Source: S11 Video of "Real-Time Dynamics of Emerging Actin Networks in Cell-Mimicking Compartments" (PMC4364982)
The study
The authors confine purified actin filaments in flow-free, cell-sized microfluidic chambers (0.5 µm high, 5–30 µm wide). Each chamber exchanges molecules with a supply channel only by diffusion, through a narrow connecting channel. They add and then remove bundling agents (Mg2+ ions, PEG polymers or filamin) and film the actin, using long or short filaments.

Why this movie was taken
It is the removal step for short filaments bundled with PEG, a crowding agent acting by depletion interactions (5% w/v, M.W. 8000). Filaments were restricted to about 1 µm with gelsolin, a severing and capping protein. The supply channel is switched to the same actin solution without PEG. There are no cells: this is rabbit skeletal muscle actin (3 µM), about one part Atto488-actin to ten parts actin. White is actin fluorescence (epifluorescence, 100x objective). One circular chamber is shown. The movie is stated to play at 10x real time; the frame interval is not given and no clock is printed. Scale bar 2 µm.

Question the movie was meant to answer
What happens to the actin structures in the chamber when PEG is removed, and with what time course?

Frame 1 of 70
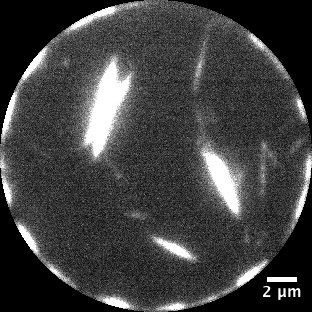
Short actin filaments, held near 1 µm by gelsolin, are packed together here by PEG rather than by any cross-linking protein. Filaments lying side by side free up volume for the polymer coils, so crowding produces an osmotic attraction that lasts only while PEG is present. Because the filaments are stiff rods, they align as they condense, and tapered, spindle-shaped bodies (tactoids) let them stay parallel while keeping surface area low.

The chamber is in this condensed state now. Three compact spindles, roughly 3 to 7 µm long, are several filaments long and so must contain many filaments staggered end to end and side by side. The largest has split, notched tips, suggesting that at least two spindles joined side by side without fully merging. More actin lies in curved patches along the wall, where depletion also favours contact with a surface, and a few faint strands are probably thin bundles. The dim, even interior suggests that relatively little actin is free, although saturation hides how dense the spindles are.

The experiment now lets PEG diffuse out while actin remains available from the supply channel. If depletion alone holds these bodies together, they should loosen into dispersed filaments, and the movie tests how fast and by what route.

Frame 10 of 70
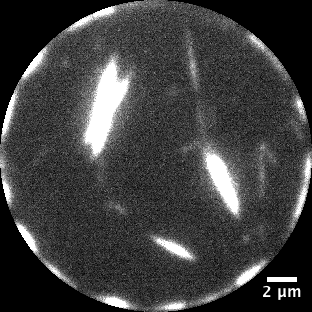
The condensed actin is holding together, so depletion attraction is still strong enough to retain nearly all of the packed filaments. The three spindles keep their positions, orientations and lengths (about 6.5, 4.6 and 2.5 µm), with no sign of erosion at their tips, and the wall patches barely change. Saturation could hide loss from the cores, but the unsaturated glow around the two large spindles falls by only about 10–25%, so any early loss is small. Either PEG has not yet fallen far enough here, or the many side-by-side contacts per filament delay escape.

The thin bundles differ in how they are held. The longest stays nearly straight while its far end swings back and forth, with its near end staying roughly in place above a spindle tip. A faint strand seems to link the two, probably a flexible hinge of a few filaments. Smaller pieces reorient repeatedly, and a strand at the notched spindle's lower tip changes direction. With no flow or motors, this reversing motion is best explained by thermal agitation, not disassembly. A forked strand between the middle spindle and the nearby wall does not move at all, and a small spot just inside the left-hand wall also keeps its place, so both are probably stuck to the floor or roof.

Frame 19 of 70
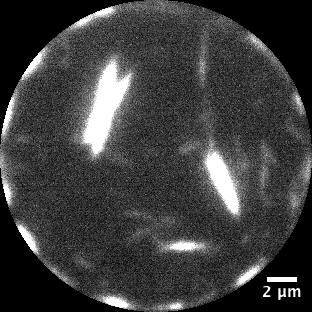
Depletion attraction now seems to be weakening, and the chamber's smaller and wall-bound actin shows it first. The smallest spindle loosened before it moved: its bright core had begun to shrink slightly by about frame 12, mainly at one end, while it still lay in place. Between frames 15 and 16 it came free, turning by about 15° and jumping about 1 µm in one step. It then slid on to almost 2 µm from where it began and, by frame 19, had jumped back and turned about 30° in all. Its bright core is now about a third smaller and its outer outline about a sixth smaller, although blur from its own motion may contribute. PEG also presses bundles against surfaces, so the spindle was probably pinned to the floor or roof, and thermal motion took over once both that contact and its own packing had weakened. The faint strands now beside it could be filaments it has shed, but they could also be drifting bundles.

The wall patch nearest the middle spindle has lost about 40% of its signal and spread inward as a diffuse haze, mostly in the last two frames, and the lower right patch has lost about a third. The other wall patches are dimming only slightly. The two large spindles are unchanged in outline and in the glow around them, which argues against a large hidden loss from their cores. The long thin bundle still swings about its hinge.

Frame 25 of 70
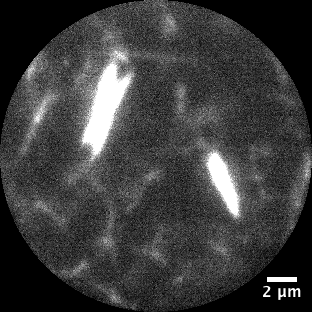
Actin is now breaking out of its condensed state, and the smallest bodies go first. The small spindle kept turning, shortened, and was gone within one frame step, between frames 21 and 22, leaving faint, bent strands where it had been. Nothing as bright turned up elsewhere in the chamber, and the narrow connecting channel is an unlikely exit for a body this size, so it probably dispersed rather than drifted away. The wall patches went too, the right-hand one first, then the lower right, then the bottom and lower left between frames 22 and 23; the upper left band is reduced to about a third, and one left-hand strand now lies free of the wall. As the wall lost signal the interior gained it while the chamber as a whole stayed about equally bright, which suggests that the filaments moved from the wall into solution rather than leaving or depolymerising.

This abruptness suggests a threshold: as PEG falls, filaments with few neighbours lose enough attraction for thermal motion to free them. Many released strands exceed 1 µm and change shape from frame to frame, so they are probably loose chains of overlapping filaments rather than single ones. The long hinged bundle has also lost its continuous form.

The two large spindles keep their outlines, apart from a slightly deeper notch in one lower end. Their interior filaments have more neighbours and must leave from the surface.

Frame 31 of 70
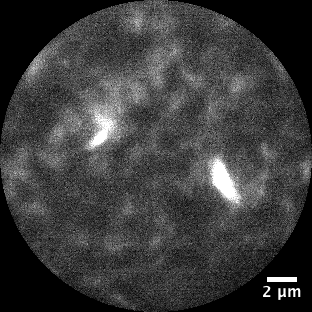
Loss of depletion attraction has now reached the large spindles, which shrink over a few frames and then collapse. Both held their size until about frame 27, when the unsaturated glow around them was still as strong as at frame 19, so this lag is not just saturation hiding earlier thinning. From frame 28 both began to lose material. A frayed plume grew at the notched spindle's shorter upper lobe and was clear by frame 29; the lobe was lost by frame 30, when the body had about four fifths of its former bright area. In the next frame step most of the rest broke up, leaving a bent remnant about 2 µm long. The middle spindle shortened in step with it, first at its upper end, from about 4.5 µm at frame 29 to 4.0 and then 3.3 µm. Loss from tips and lobes fits filaments there having the fewest neighbours, and the parallel decline suggests that both bodies crossed a common PEG threshold, with each lost filament leaving its neighbours less tightly held.

A patchy haze now surrounds the remnant and fills much of the chamber, which suggests filaments spreading by diffusion rather than depolymerising. The distinct strands have also mostly given way to blurred, short-lived patches, though some of that blur may be defocus.

The larger spindle went first, so size alone does not set the order: its joined, notched structure may have made it weaker, or PEG may have fallen sooner there.

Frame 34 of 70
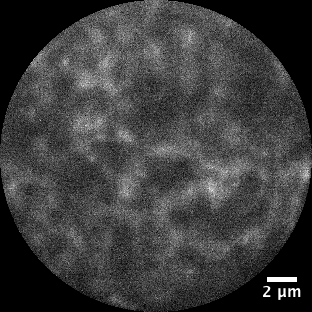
The last condensed actin has now dispersed, so depletion attraction no longer holds any spindle together. The notched spindle's remnant was gone after one frame step. In that same step the middle spindle shrank to a thin rod a little under 2 µm long, its lower end fraying into a bent, dimmer tail, and one step later no compact body was left. Loss from an end again fits filaments there having fewer neighbours. The near-simultaneous collapse of both bodies supports a shared PEG threshold over a large local difference.

The freed actin remains as a mottled haze whose patches and gaps rearrange at every frame, still somewhat brighter near the former spindles. Monomers should spread into an even glow, and gelsolin-capped filaments lose subunits from their free pointed ends at only about 0.17 per second without helper proteins (PMC5505869), which would take a 1 µm filament over half an hour. The haze is therefore probably intact filaments, not yet fully mixed by diffusion. One faint wall patch near the middle spindle's site persists, perhaps filaments still loosely held there.

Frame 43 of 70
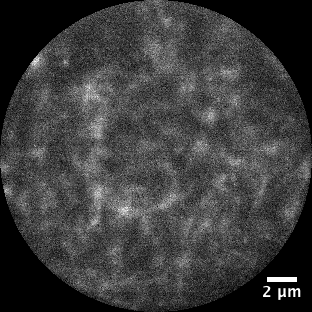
The freed actin stays dispersed and keeps mixing, as expected if too little PEG remains to hold filaments together. No spindle re-forms. Patches and bent strands appear and vanish between frames, and the former spindle sites have been no brighter than the rest of the chamber since about frame 36, so diffusion seems to have erased that history.

The remaining mottling may need no attraction at all. At 3 µM, 1 µm filaments would number only about two or three per square micrometre of a chamber this shallow, so chance crowding alone should look patchy. The thin curved strands, some several micrometres long, sharpen across the whole field in one step at frame 41, as do several fixed spots, so this is most likely a change of focus rather than new bundling. The strands are probably chance overlaps or a few longer filaments.

Visible texture still argues against wholesale depolymerisation. The same sharpening reveals compact spots at the left-hand wall and one in the upper right interior that keep their places, so they are probably filaments stuck to a surface, and may have been there, out of focus, before. The faint wall patch near the middle spindle's former site also persists.

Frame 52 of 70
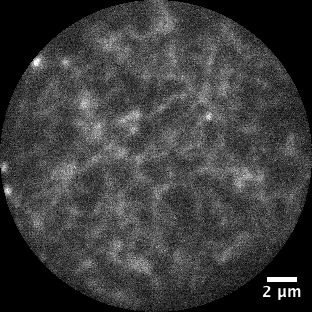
The actin has settled into a dispersed state, with no sign of renewed condensation, as expected if depletion attraction is now too weak to hold filaments together. No spindle or wall band re-forms, and the haze has neither clearly faded nor brightened, so there is no sign of large net actin loss to the supply channel or of wholesale depolymerisation.

Free filaments rearrange faster than the frames sample them: patches and gaps differ even between successive frames. A straight strand about 3 µm long, now crossing the upper middle of the chamber, was absent one step earlier. The early hinged bundle, by contrast, stayed recognisable while swinging, so this brief strand is more likely a chance alignment, which argues against residual bundling.

The last patch of wall-held actin, near the middle spindle's former site, has faded almost to the level of the haze over this interval. It was diffuse, so it was probably loosely held filaments released slowly, though a small focus drift could contribute. A small minority of the actin does not mix. Compact spots at the left wall, one just inside it, and the one in the upper right interior keep their places while the haze turns over, so they are probably filaments or small aggregates adsorbed to the chamber surface rather than held by PEG.

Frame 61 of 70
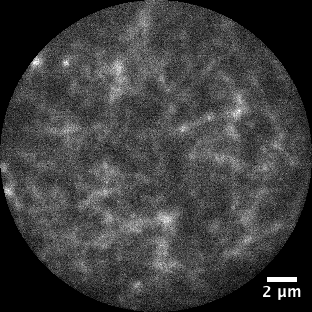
The actin remains a dispersed population of mobile filaments, with no visible change of state. No spindle or wall band has re-formed since the last compact body vanished, and the last diffuse wall patch, near the middle spindle's former site, is now indistinguishable from the haze. For short filaments the PEG-driven condensation therefore looks almost fully reversible on this time scale, apart from the small stuck fraction. Brighter patches and strands, including a short rod near the chamber centre, come and go within a frame or two. This fits thermal motion and chance overlap, and the texture shows no overall trend toward fading or coarsening.

The stuck spots at and just inside the left wall, and the one in the upper right interior, keep recurring at the same places while their surroundings turn over. The interior ones are probably filaments or small aggregates adsorbed to the floor or roof. The upper right spot now lies along an apparent strand about 4 µm long, which is therefore probably at least partly passing filaments overlapping an anchored one, rather than a renewed bundle.

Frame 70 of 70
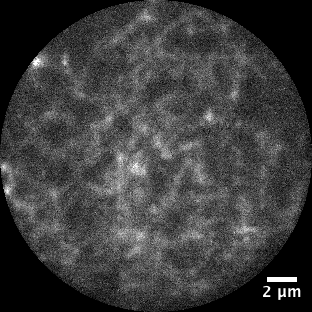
The actin ends the movie as it has been since about frame 34: dispersed, mobile filaments with no lasting bundles, as expected once too little PEG remains to hold them together. Brighter knots and bent strands near the centre still differ from frame to frame, so they are probably thermal rearrangements and chance overlaps.

The stuck filaments provide a useful control. The spot in the upper right interior keeps its place throughout, while the 4 µm strand that ran through it is gone in the next frame. This supports passing filaments overlapping an anchored one. The left-hand spots also stay.

Overall, condensed short-filament actin held through a lag, lost its small spindle and most wall-bound actin around frames 17–25, and lost its large spindles between about frames 28 and 33. In other work, PEG of similar size bundles actin only above about 2% (PMC2443286, at 9.5 µM actin), so the lag may be the time PEG takes to fall from 5% to near such a threshold. The nearly simultaneous loss of the large bodies fits that. Without a frame interval, I cannot turn this sequence into seconds.

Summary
PEG coils push short, stiff actin filaments together because overlapping their excluded volumes frees space for the polymer. At the start this attraction holds the filaments in three spindle-shaped tactoids and in patches along the wall. PEG leaves only by diffusion, so the attraction should fade gradually, yet the actin responds after a lag. Through frame 10 the spindles keep their size and only thin bundles move, swinging thermally. From about frame 12 the smallest spindle's core starts to shrink; it comes free at frame 16, drifts and turns, and some wall patches loosen from about frame 17. By frame 25 that spindle and most wall patches have dispersed into the interior. The two large spindles hold until about frame 27, shrink together from frame 28, collapse between 30 and 32, and are gone by frame 33. From then to frame 70 the actin is a mottled, constantly rearranging haze, probably intact filaments mixing by diffusion, with a few spots stuck at surfaces. The last diffuse wall patch fades by about frame 53. Times are in frames because the interval is unknown.

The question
Removing PEG disperses the short-filament structures almost completely, apart from a small stuck fraction, and no spindle re-forms. The course is a lag (frames 1–10), loosening and loss of the small spindle and most wall-bound actin (about 12–25), loss of the large spindles (28–33), then a steady dispersed state (34–70). Frames 1, 19, 30 and 34 show the transition; 52 and 70 show that it lasts. The movie answers the outcome clearly but the time course only partly: order and relative timing are visible, but seconds are not. PEG concentration is not measured, saturation may hide some core thinning, focus appears to shift at frame 41, and this is one chamber. The companion movies fit this reading: long-filament PEG bundles also disperse into a haze, but in a movie sped up 333-fold rather than 10-fold, so probably more slowly, while in the filamin-removal movie (600-fold) bright spindle-shaped clusters are still there at the end.

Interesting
1. The large spindles shrink and collapse together after a long lag, suggesting a cooperative threshold in attraction. Moderately sure: the unsaturated glow around them stays nearly level from frame 10 to 27, so saturation alone does not explain the lag, and bundling by PEG of similar size begins only near 2% in other work (PMC2443286). Test with fluorescent PEG and stepped PEG concentrations, comparing spindles of different sizes and positions.

2. The smallest spindle comes free and drifts before dispersing. Its core had already begun to shrink a few frames earlier, so cohesion between filaments and attachment to the floor or roof may weaken together, rather than attachment failing first. Tentative, from one spindle. Test by tracking rotation and unsaturated brightness in many chambers of different heights or surface coatings as PEG falls.

3. Some actin keeps its place while the haze turns over. The spot just inside the left wall and a forked strand near the right wall are already fixed in frame 1; the spot lasts to the end, and only a faint trace of the strand remains. The upper right spot and the left wall spots become sharp in one step at frame 41, when the whole field sharpens, so they were probably stuck earlier but out of focus, not newly adsorbed. Similar fixed wall spots and a fixed thin strand are present at the start of the companion movie of PEG-induced cluster formation, and the spindle there grows where the strand lay, so stuck actin may seed spindles. Confident they are stuck, unsure what they are. Test with improved passivation, focal stacks, a PEG-free control and repeated PEG cycles.

